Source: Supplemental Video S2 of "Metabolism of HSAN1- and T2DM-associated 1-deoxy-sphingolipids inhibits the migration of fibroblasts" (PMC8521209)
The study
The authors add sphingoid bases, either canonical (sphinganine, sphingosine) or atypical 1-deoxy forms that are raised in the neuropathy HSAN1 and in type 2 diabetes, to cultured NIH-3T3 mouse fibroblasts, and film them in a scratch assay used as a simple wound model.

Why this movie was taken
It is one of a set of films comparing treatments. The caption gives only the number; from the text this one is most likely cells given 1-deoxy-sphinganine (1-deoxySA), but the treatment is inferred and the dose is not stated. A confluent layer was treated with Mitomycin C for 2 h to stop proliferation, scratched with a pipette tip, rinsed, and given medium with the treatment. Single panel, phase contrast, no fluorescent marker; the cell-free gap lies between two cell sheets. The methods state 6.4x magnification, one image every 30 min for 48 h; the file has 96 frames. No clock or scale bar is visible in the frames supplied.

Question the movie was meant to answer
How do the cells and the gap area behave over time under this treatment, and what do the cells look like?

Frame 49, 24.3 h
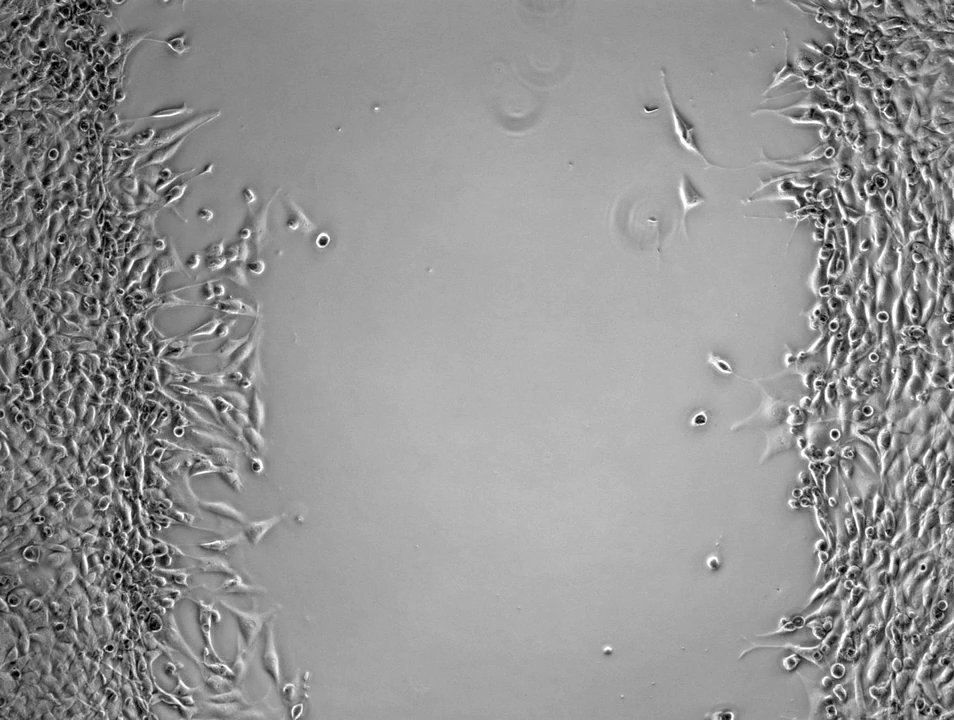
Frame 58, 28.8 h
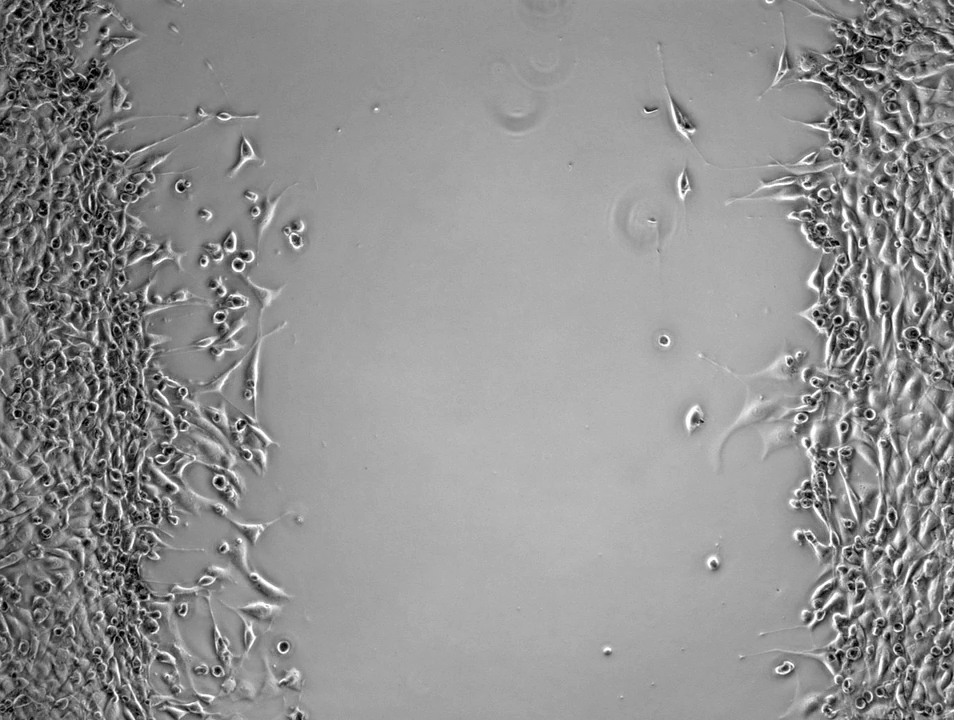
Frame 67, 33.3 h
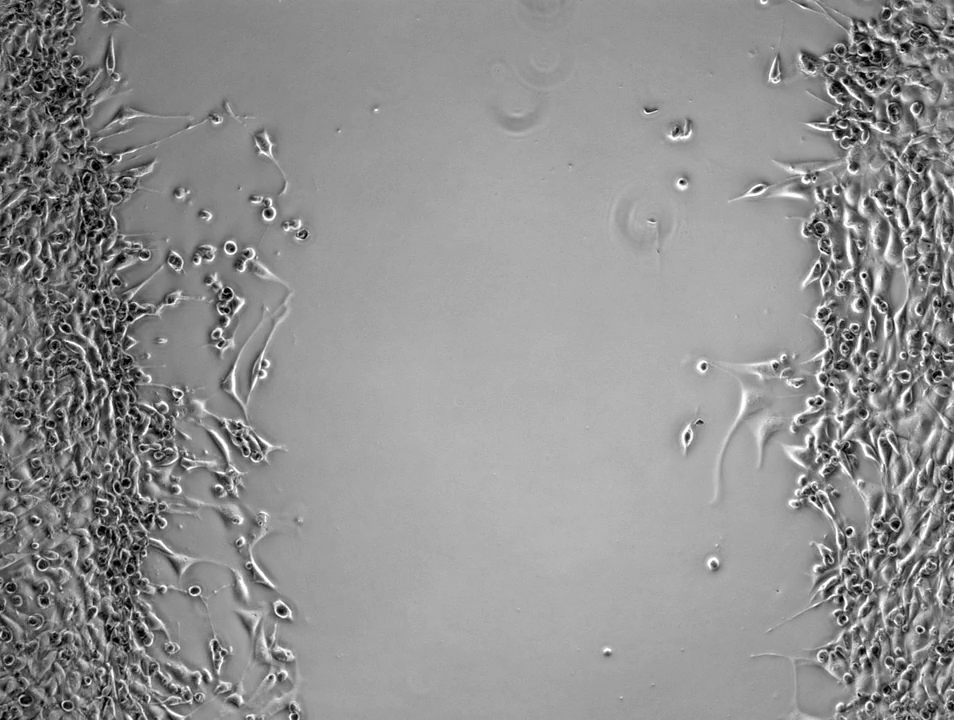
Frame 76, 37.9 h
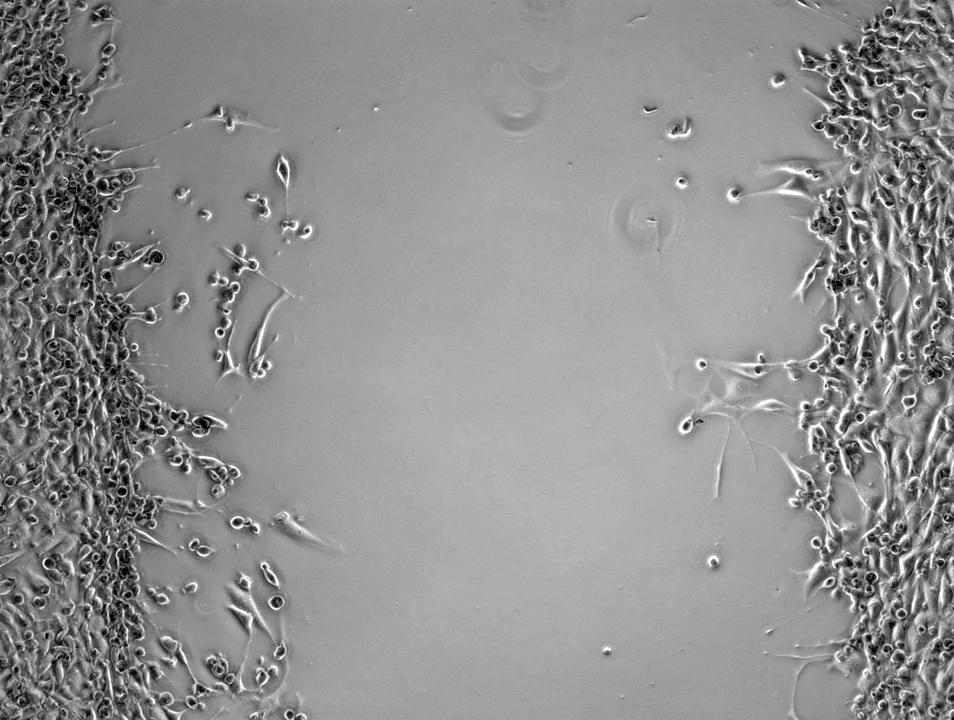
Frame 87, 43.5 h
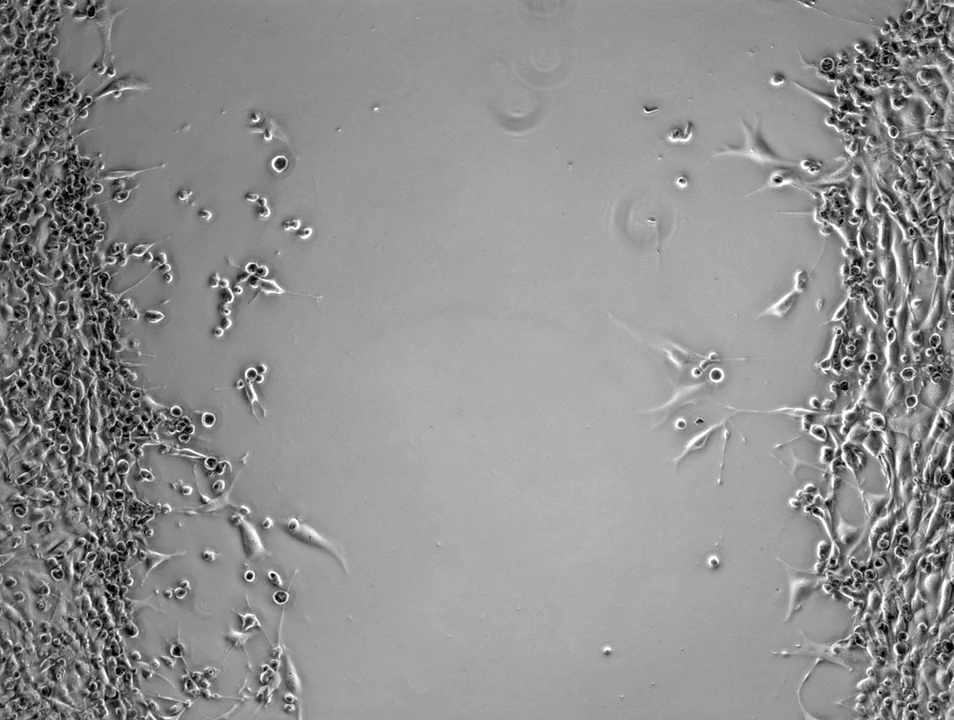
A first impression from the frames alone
Fringe stops at a nearly straight line parallel to the scratch, and later cells barely pass it. Seen: by 24-27 h the torn-side front is unusually straight over much of its length, with one long cell lying along it parallel to the wound. Almost all later outposts stay at or behind this line to 48 h; only the flat leader crosses it, slightly, and then stalls. On the cleaner side the escapees also stop within a narrow strip. Inference: the cells may be reaching the end of a strip of leftover matrix. A sheet peeled and rolled back by the tip could leave its fibronectin footprint on the dish, which would limit how far cells can spread independently of the lipid. Alternatives are a tension arc between leaders, or migration that simply ran out as cells became sick.

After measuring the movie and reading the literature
Treated cells stop advancing along a rough line
In this one lipid-treated scratch, most cells leaving the torn edge halt at a roughly similar distance after about a day; this fits the lipid's already published arrest of migration better than an invisible edge in the dish, which was not tested.

The deciding test, staining matrix in the gap, does not exist in this data set, and each treatment has one film. The cause below is therefore inferred.

After the scratch, the torn left edge sends out a fringe of fibroblasts. The first reader saw it halt along a line parallel to the wound and suspected the edge of leftover matrix.

The halt is real. The front moves at 4.3 px per frame, then near frame 47 (about 23 h) drops to 0.6. In the final 24 h the median row gains 10 px. The line is rougher than described: 14 of 51 measured bands ended beyond x=310 and 5 beyond 330, and separate stretches stop near 279, 302 and 327 px. For some ten frames several cells end flush on one straight stretch, with a long cell lying along it. Such runs are as long on other edges. The cleaner side has a narrow strip but no line.

Two results favour a boundary. This front straightens as it stops, and where a band ends does not depend on where it was at frame 40. The right edge of the 4 uM 1-deoxySO film does so too, but later roughens. Straight stretches with cells lying along them appear in 4 of 5 companion films, including vehicle, so they are not specific to this lipid.

Other results speak against it. One leader crosses at about 5.5 px per frame, unslowed, before halting some 50 px on. Final distance runs from about 45 to 218 px across 12 edges. The halt coincides with detected round bodies rising from 8 to 51.

The arrest reading has its own problems. Bands stop over frames 36-74, not together. Vehicle fronts also slow, at frames 52-64. Fringe texture keeps changing, the published curve peaks earlier, near 15 h, and the authors report no loss of viability.

Averaged early frames show straight lines, probably tip scores, in two other films; cells cross them at least in part, and none stands out here. An invisible protein edge is not excluded.

The paper already reports the main event: Fig. 2A's legend says deoxy-lipid-treated cells stop completely after 24 h. Fig. 3 was not opened. Tip damage to surfaces is a known weakness of scratch assays.

My reading: published lipid arrest, with front cells rounding or turning along the free edge, about 70%. Matrix edge about 15%, untested.

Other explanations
1. Edge of leftover matrix. About 15%. Needed tests: fibronectin stain, recoated dish, insert; none can be run here. FOR: S2 left straightens with loss of memory; S3 right to frame 66 does too (slope 0.02, SD 34 to 17); S5 left starts late (lag ends frame 43) yet slows at 125 px, but bootstrap 44-129; straight lines in the gaps of S5 and S7, inferred to be tip marks, lie inside the cleared gap. AGAINST: one leader crossed unslowed; stretches stop ~50 px apart; S3 right roughens again to SD 35; distances differ among films. A strip of varying width would survive the last point.
2. Groove in the plastic. About 3%. No line stands out at x~300 in S2, and the line search had no clear winner there. The averaged images show lines in S5 and S7 (the automatic search caught only S5); S5 cells cross it in part and elsewhere stop short, S7 cells cross it.
3. Tension arcs or alignment along the free edge as the main cause. About 10%; as a contributor to the straight look, likely. Long cells lie along fronts in vehicle, S3 and S5. Does not by itself explain the arrest; no actin image.
4. Drift, splice or threshold artefact. Unlikely, about 2%: arrest visible by eye, stage steady.

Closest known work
Nearest, opened: PMC8521209, same cells, lipid and arrest; reports area, not front shape. PMC6747784, opened in passages: NIH-3T3 barrier wound; says tips can damage the surface and coatings, and closure is faster on coated halves; no stop line described in what I read. PMC12731330, opened but only an abstract passage returned: ECM damage as a scratch-assay weakness. Seen only as abstract openings: PMC9954450 (microfluidic wound on different matrices), PMC4821351 (1-deoxysphinganine and p38 stress in mouse embryonic fibroblasts). Left as new: only the description that one edge's front became straighter as it stopped, a single-edge feature. Five searches found no such report.

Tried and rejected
Single-frame row fronts were polluted by floating bodies and optical rings; replaced by temporal change and cumulative reach. S4 left and S7 stay poorly measured. No visible line in S2's dish before cells arrive, while the averaged images do show lines in S5 and S7. Those lines as barriers: rejected. One fixed strip width across films: rejected, knee distances 83-189 px among the better-fitted edges. My earlier statement that S3 left straightens like S2 left is withdrawn: its SD was 15 at frame 40, 32 at 56 and 16 at 94. Longest straight run is not special in S2 left: 168 px, against 120-228 px on other edges.

